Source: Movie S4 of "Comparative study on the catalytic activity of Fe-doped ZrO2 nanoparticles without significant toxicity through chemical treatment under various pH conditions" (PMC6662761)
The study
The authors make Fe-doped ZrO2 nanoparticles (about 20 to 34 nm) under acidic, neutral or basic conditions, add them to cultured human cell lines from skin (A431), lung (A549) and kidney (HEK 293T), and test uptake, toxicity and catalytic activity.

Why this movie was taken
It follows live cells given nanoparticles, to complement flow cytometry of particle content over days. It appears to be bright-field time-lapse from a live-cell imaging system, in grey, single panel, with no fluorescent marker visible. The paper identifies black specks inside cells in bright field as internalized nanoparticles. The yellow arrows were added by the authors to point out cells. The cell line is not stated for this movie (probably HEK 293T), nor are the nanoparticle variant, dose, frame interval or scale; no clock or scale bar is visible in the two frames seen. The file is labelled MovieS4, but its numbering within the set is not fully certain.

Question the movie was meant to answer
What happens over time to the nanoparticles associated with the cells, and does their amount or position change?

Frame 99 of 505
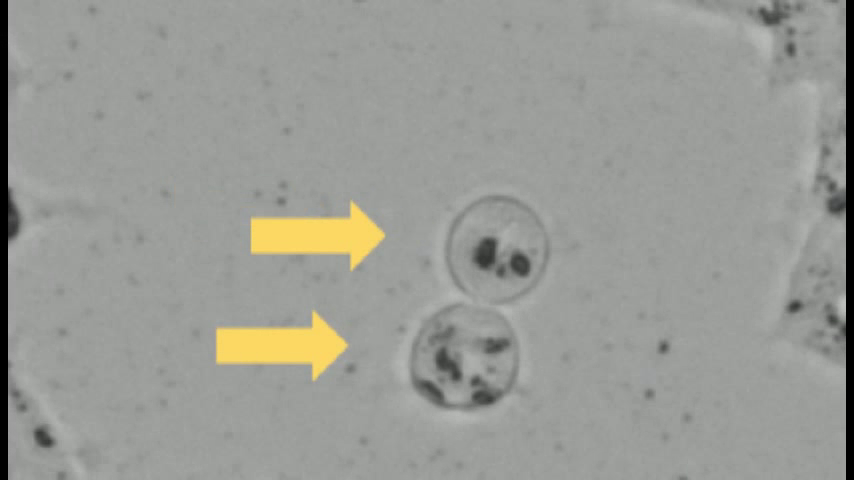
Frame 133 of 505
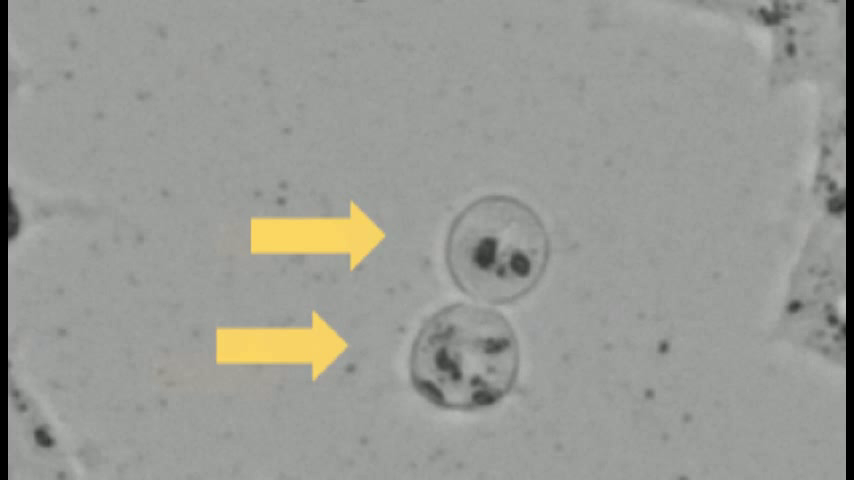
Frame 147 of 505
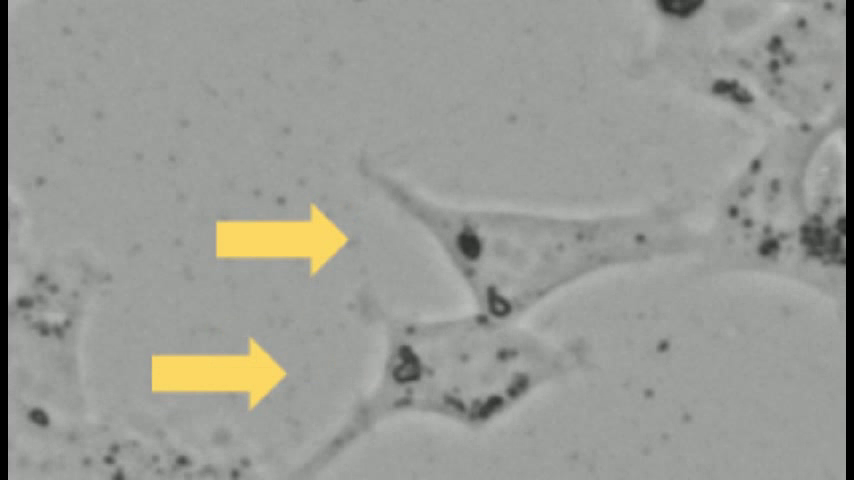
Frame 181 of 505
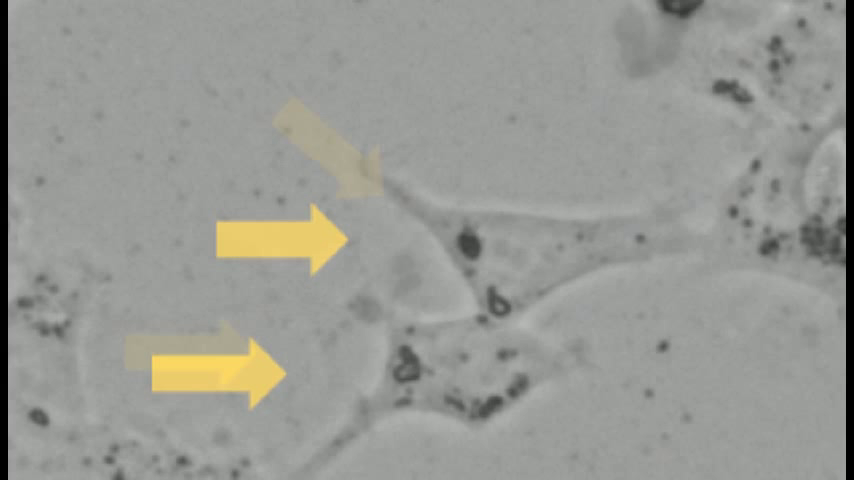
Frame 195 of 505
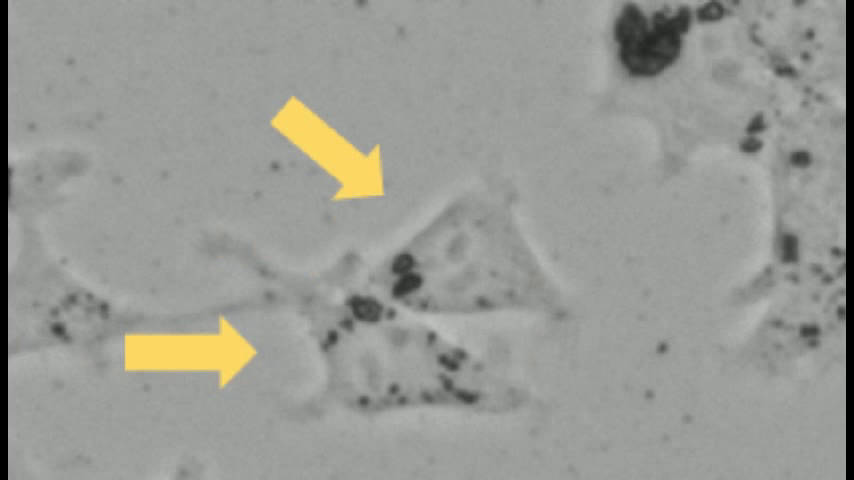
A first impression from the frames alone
The sisters keep different cargo packing: two large bodies in one, many small ones in the other. Seen: when round (99) the upper cell holds two compact clumps and the lower holds more, smaller bodies. The contrast recurs in the stills where ownership is fairly clear: one clump plus a ring at the contact (147), two clumps (195), a bilobed mass (243), a ring plus a clump (291) and two bodies (457 and 483-505), while the lower cell keeps many small bodies. Inference: the large bodies may be long-lived compartments that rarely split or fuse and are inherited as units. A few large bodies would make inheritance by count coarse, so packing before division could set how unequal the sisters are. At 339 ownership is unclear, and division itself was not recorded.

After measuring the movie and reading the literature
Two particle lumps recur in one sister cell
In one presumed pair of sister cells, one sister holds most of its nanoparticles in two large lumps that recur at similar size in 7 of 8 scored pictures, while the other holds large and many small lumps, an uneven sharing that chance alone would give about one time in three.

The deciding tests - tracking each body continuously with a membrane marker and z-stacks, over many divisions - cannot be run on this film. It is a cross-faded slide show of 11 stills, giving nine views of one presumed sister pair, eight of them scorable.

What a dividing, particle-loaded cell hands on is its particle-filled bodies. In all eight scored stills the upper sister keeps 80-96% of its segmented darkness in its two largest bodies, against 36-66% in the lower sister. In seven of eight the two are separate and similar in darkness (54/34 at first, 57/37 late, 41/30 last). Their spread (CV about 0.1) is tighter than random large bodies from the same stills would give, though that test was chosen after seeing the pair.

The contrast as first written fails. The lower sister has as many or more large bodies in most stills; what differs is that the upper one has few small bodies. Nor do the lower sister's biggest bodies recur tightly (CV 0.25, or 0.20 with a junction body of uncertain owner). The undivided mother goes from 9 to 15 bodies between two stills at nearly the same total darkness, and in the S1-labelled film large masses open into many bodies as one cell respreads. A dark lump can therefore be a pile.

Unequal sharing needs no special mechanism. Mother (251) and sisters (96 + 147) match in darkness. Coin-toss sharing of the ten bodies at frame 102 gives as strong a packing contrast in 33% of trials and as uneven an amount in 61%; the mother's 15-body count is less comfortable (P = 0.035), but that count is unstable. Movie S3 shows no consistent packing contrast in 0 of 2 divisions, and one recurrent large body in 1 of 4 daughters.

I put chance partition with some durable bodies at 65%, changing clusters or overlap at 25%, and biased sorting or mistaken identity at 5% each. Durability is suggested for two bodies in one cell; lack of fission or fusion is untested.

The source paper reports retention and dilution by division, not sister comparisons, in the passages and the two figures opened. Unequal, random passing of particle aggregates has been filmed (PMC3742022), and inheritance of shared compartments as units has been stated (PMC7671523). Only the repeated sizes of two bodies in one daughter are left as new, and they rest on one pair.

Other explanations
1. Overlap, focus, or loose clusters that open and close: about 25% as the main account. For: bright-field projection; mother 9 to 15 bodies at equal total; in the S1-labelled movie large masses in one round cell open into many small bodies; ring/solid look changes. Against: tight recurrence of the upper pair in differently shaped cells.

2. Biased sorting or a lasting sister difference in fusion: about 5%. For: 8/8 stills same sign; P = 0.035 on the mother's body count. Against: P = 0.33 for packing at 102; two S3 pairs show no consistent contrast (top two, white 0.60-0.77 vs 0.59-0.80; yellow 0.37-0.56 vs 0.43-0.51).

3. Not sisters, or arrow swap between stills: about 5%. For: division not shown; ownership unclear at 337-372. Against: touching round pair, matching total, authors' arrows.

Continued uptake is a possible added contributor; loose deposits near the cells vanish in later stills, which could be uptake or sweeping by cells.

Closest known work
Nearest: PMC3742022 (opened), time-lapse of quantum-dot aggregates in rat pancreatic stem cells, passed equally or unequally; one daughter with no label in about 50% of divisions; described as random. Same: visible aggregates shared unequally. Differs: different particle and cell; no comparison of packing between sisters in the passages read.

PMC7671523 (opened): theory; particles in one organelle would presumably be inherited as a unit, and few units make sharing uneven. This is essentially the proposed inference.

PMC6538724 (opened): loaded vesicles inherited by daughters; fusion at long exposure. PMC5127043 (opened): nanoparticle-induced large vesicles persisting 12 h. PMC8781846 (opened): silica-particle endolysosomes scattered through nascent daughters. PMC3722614 (vesicular inheritance in proliferating cells): could not be opened.

Left as new: only that two large bodies recur at similar size in one daughter over several stills with Fe-doped zirconia, in one pair.

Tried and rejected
Contrast as a general rule: 0 of 2 S3 divisions. 'Lower cell has only small bodies': rejected. Recurrence test in the lower cell as comparison: did not recur tightly. Stuck deposits as measurement control: stable to about 10% over stills 1-5 for the larger one (7.4-8.0), then lost in later stills. Need for non-random partition: not required at 102, but P = 0.035 on the mother's 15-body count. Cross-fades avoided by using held frames. Two split settings compared: sign unchanged, body counts changed, the 390 pair joins. A check ran out of memory. Darkness is uncalibrated and probably saturates in dense bodies.

